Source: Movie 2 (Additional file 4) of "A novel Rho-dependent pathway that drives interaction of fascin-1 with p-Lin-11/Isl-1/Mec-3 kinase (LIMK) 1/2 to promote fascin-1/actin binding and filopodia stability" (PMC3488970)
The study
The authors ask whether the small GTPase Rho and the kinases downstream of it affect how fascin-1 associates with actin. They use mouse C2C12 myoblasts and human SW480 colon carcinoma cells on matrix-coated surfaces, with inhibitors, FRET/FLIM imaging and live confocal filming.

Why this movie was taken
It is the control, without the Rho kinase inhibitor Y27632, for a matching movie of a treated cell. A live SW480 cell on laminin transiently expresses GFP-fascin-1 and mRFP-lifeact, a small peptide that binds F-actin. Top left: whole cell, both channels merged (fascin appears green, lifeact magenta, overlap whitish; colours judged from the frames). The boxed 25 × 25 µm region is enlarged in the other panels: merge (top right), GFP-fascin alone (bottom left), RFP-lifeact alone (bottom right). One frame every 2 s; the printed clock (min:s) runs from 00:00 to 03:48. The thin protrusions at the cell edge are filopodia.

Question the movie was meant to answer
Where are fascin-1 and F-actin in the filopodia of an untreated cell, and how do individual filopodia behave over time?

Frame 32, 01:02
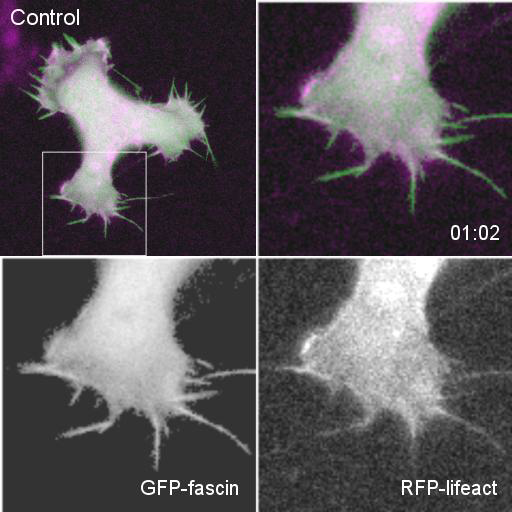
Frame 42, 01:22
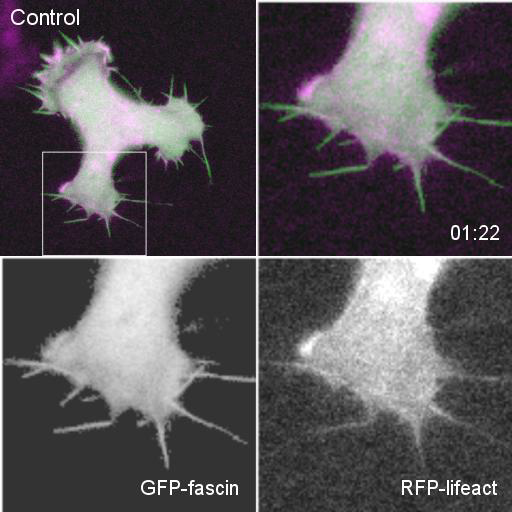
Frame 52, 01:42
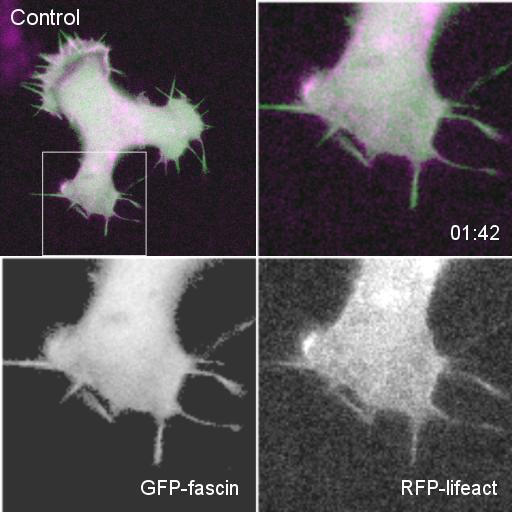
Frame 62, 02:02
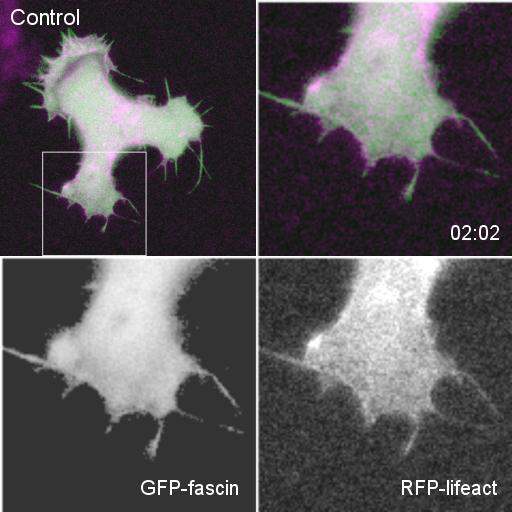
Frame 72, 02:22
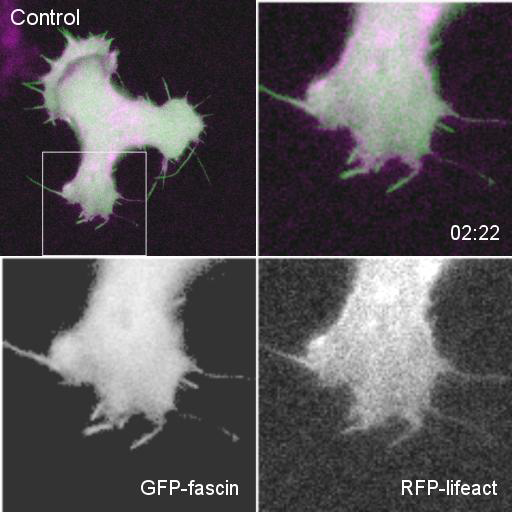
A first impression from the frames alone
Successive lower-edge filopodia sweep in the same rotational direction before folding in. Seen: the left-hand filopodium tilts toward the left corner and then folds past it (to 01:42). The central one swings the same way until it lies along the edge (02:02-02:28). The later right-cluster one repeats this sweep (03:14-03:44). All three turn clockwise as displayed. Exceptions exist: the long right-flank filopodium swings both ways, the shaft nearest the neck folds the other way, and the shaft below the left corner pivots back. From established knowledge, filopodial cores can rotate or twist, and lamellar actin can drift sideways. Inference: repetition on one edge could reflect core chirality, or simply local sideways flow of the roots.

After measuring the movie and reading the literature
Three filopodia swing clockwise, but by no rule
Three thin protrusions on one edge of one cancer cell really do swing clockwise, mainly because their tips move, until they lie along the edge, but in the cells that could be counted protrusions turned both ways (89 clockwise, 101 counter-clockwise), so no shared handedness is shown.

Two tests that the first reader's causes need could not be run: axial rotation of the shafts in 3D, and speckle flow at their roots. What follows concerns planar angle only.

The swings are real in 3 of 3 named filopodia, all on one lobe of one SW480 cell. The left shaft turns 110° clockwise in 88 s, the central one 76° in 36 s before lying along the edge, the right one 64° in 42 s. The left is already turning at frame 9. The central one turns back 17° between frames 29 and 45. The left and central shafts disappear against the edge; the right one still lies along it at the end.

Counting does not support a shared handedness. On the same lobe, right-flank shafts turn the other way by 57°, 31° and 21°. The main cell has 32 clockwise and 21 counter-clockwise tracks (p = 0.17), the three control-like fields 58:50 (p = 0.50), and all seven fields 89:101 (p = 0.42). Some subsets lean: the right lobe clockwise 16:7 (p = 0.09), drug-treated and LIMK fields counter-clockwise 31:51 (p = 0.035, uncorrected, post hoc), but fields do not differ significantly (p = 0.19). The tracker recovers synthetic turns of both signs but fragments real filopodia, so weak biases stay open.

Sideways root flow is not shown as the main cause. With hand-anchored roots, root movement alone gives -2°, +4° and +16°, and tip movement alone 104°, 62° and 70°. A mask-based root disagrees for the left shaft, giving 37-43° of 66-72°, and is unreliable for the others. Overlays favour the small root movement. A contribution is therefore possible.

Rearward folding was also tested: 18 of 26 large turns go toward the lobe neck (p = 0.08), but only 5 of 9 on this lobe. Neighbours agree in 29 of 46 pairs (p = 0.07). Neither is significant.

In the passages read, the source paper describes filopodia initiating, extending and retracting in 1-3 minutes and plots tip displacement, not angle. Its Figure 4C shows a filopodium on another lobe of this cell tilting counter-clockwise. The nearest paper opened, PMC8960877, already reports filopodia sweeping about the base with biased 3D rotation; PMC5736583 reports right-screw rotation in growth cones. PMC7296148 and PMC2910478 cover lateral movement.

Conclusion: a true observation of ordinary sweeping. The common direction is best read, by inference, as three same-sense examples from a two-way population; what drives each swing is untested.

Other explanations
1. Chiral core (shaft spin giving a fixed in-plane direction): about 5%. For: biased rotation is published for other cells (PMC8960877, PMC5736583); right lobe 16:7. Against: 58:50 in control-like fields, the central shaft's own reversal, opposite turns on the right flank and in Fig 4C. The decisive test, axial rotation in 3D with a known optical orientation, cannot be run on a planar film.
2. Sideways flow of the roots as the main cause: about 8%. For: the mask-based root gives the left shaft 37-43° of 66-72°. Against: hand-anchored roots give -2°, +4°, +16°, overlays show the attachment wandering only about 1 µm, and tip movement alone accounts for most of the angle under both definitions for left. A contribution from roots is not excluded. Speckle flow could not be measured.
3. Rearward folding toward the neck, or local coherence: about 10%. For: 18 of 26 large turns in this cell rearward (p = 0.08); neighbours agree in 29 of 46 pairs against 23.5 expected (p = 0.07). Against: 31 of 51 for all turns (p = 0.16), lower lobe itself only 5 of 9; axes set by eye after viewing.
4. Artefact: <2%. Against: opposite turns of neighbouring shafts, no repeated or spliced frames in the GFP zoom.

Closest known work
Nearest: PMC8960877 (Nat Commun 2022; opened, passages): filopodia sweep and rotate about the base in several cell types, including cancer lines; of 68 tips 51% counter-clockwise, 9% clockwise, 40% unresolved, in 3D seen from the tip. Same: sweeping about the base. Differs: 3D axial rotation with bias; here planar tilt without shown bias. Left as new: nothing beyond SW480 examples.
PMC5736583 (Nat Commun 2017; opened, passages): right-screw rotation of growth-cone filopodia, with clockwise neurite growth. Differs: neurons, 3D, population bias.
PMC7296148 (2020; opened, passages): lateral drift of actin bundles carried by lamellipodial flow. Differs: bundles drift; here tips move more than roots.
PMC2910478 (2010; opened, passages): lateral filopodia move along the edge or toward the cell body and disappear. Similar end, by lateral movement rather than pivoting.
PMC3488970 (source; opened, passages): cites fold-back of keratocyte filopodia into arcs.

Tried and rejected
- Mask tracker (21 tracks) and ridge tracker fragment or miss the three sweeps; they were measured with hand-set anchors refined on the ridge image, so root and tip positions partly inherit the anchors.
- Independent mask-based roots: disagreed for the left shaft, covered few central frames, unstable for the right; reported above, not used as the main measure.
- Zoom-panel ridge tracks (6:6 in main, 9:12 in S5) and their whole-cell duplicates were not pooled twice.
- Rearward rule and neighbour agreement: not significant.
- The perturbed-field lean (31:51, p = 0.035) was found post hoc, mixes drug and LIMK cells, and is uncorrected for several subsets.
- Lifeact speckle flow was not attempted (channel too noisy). S10 was not opened (five-movie limit).
- Two searches aimed at filopodial chirality or sweep in carcinoma cells found no closer case.

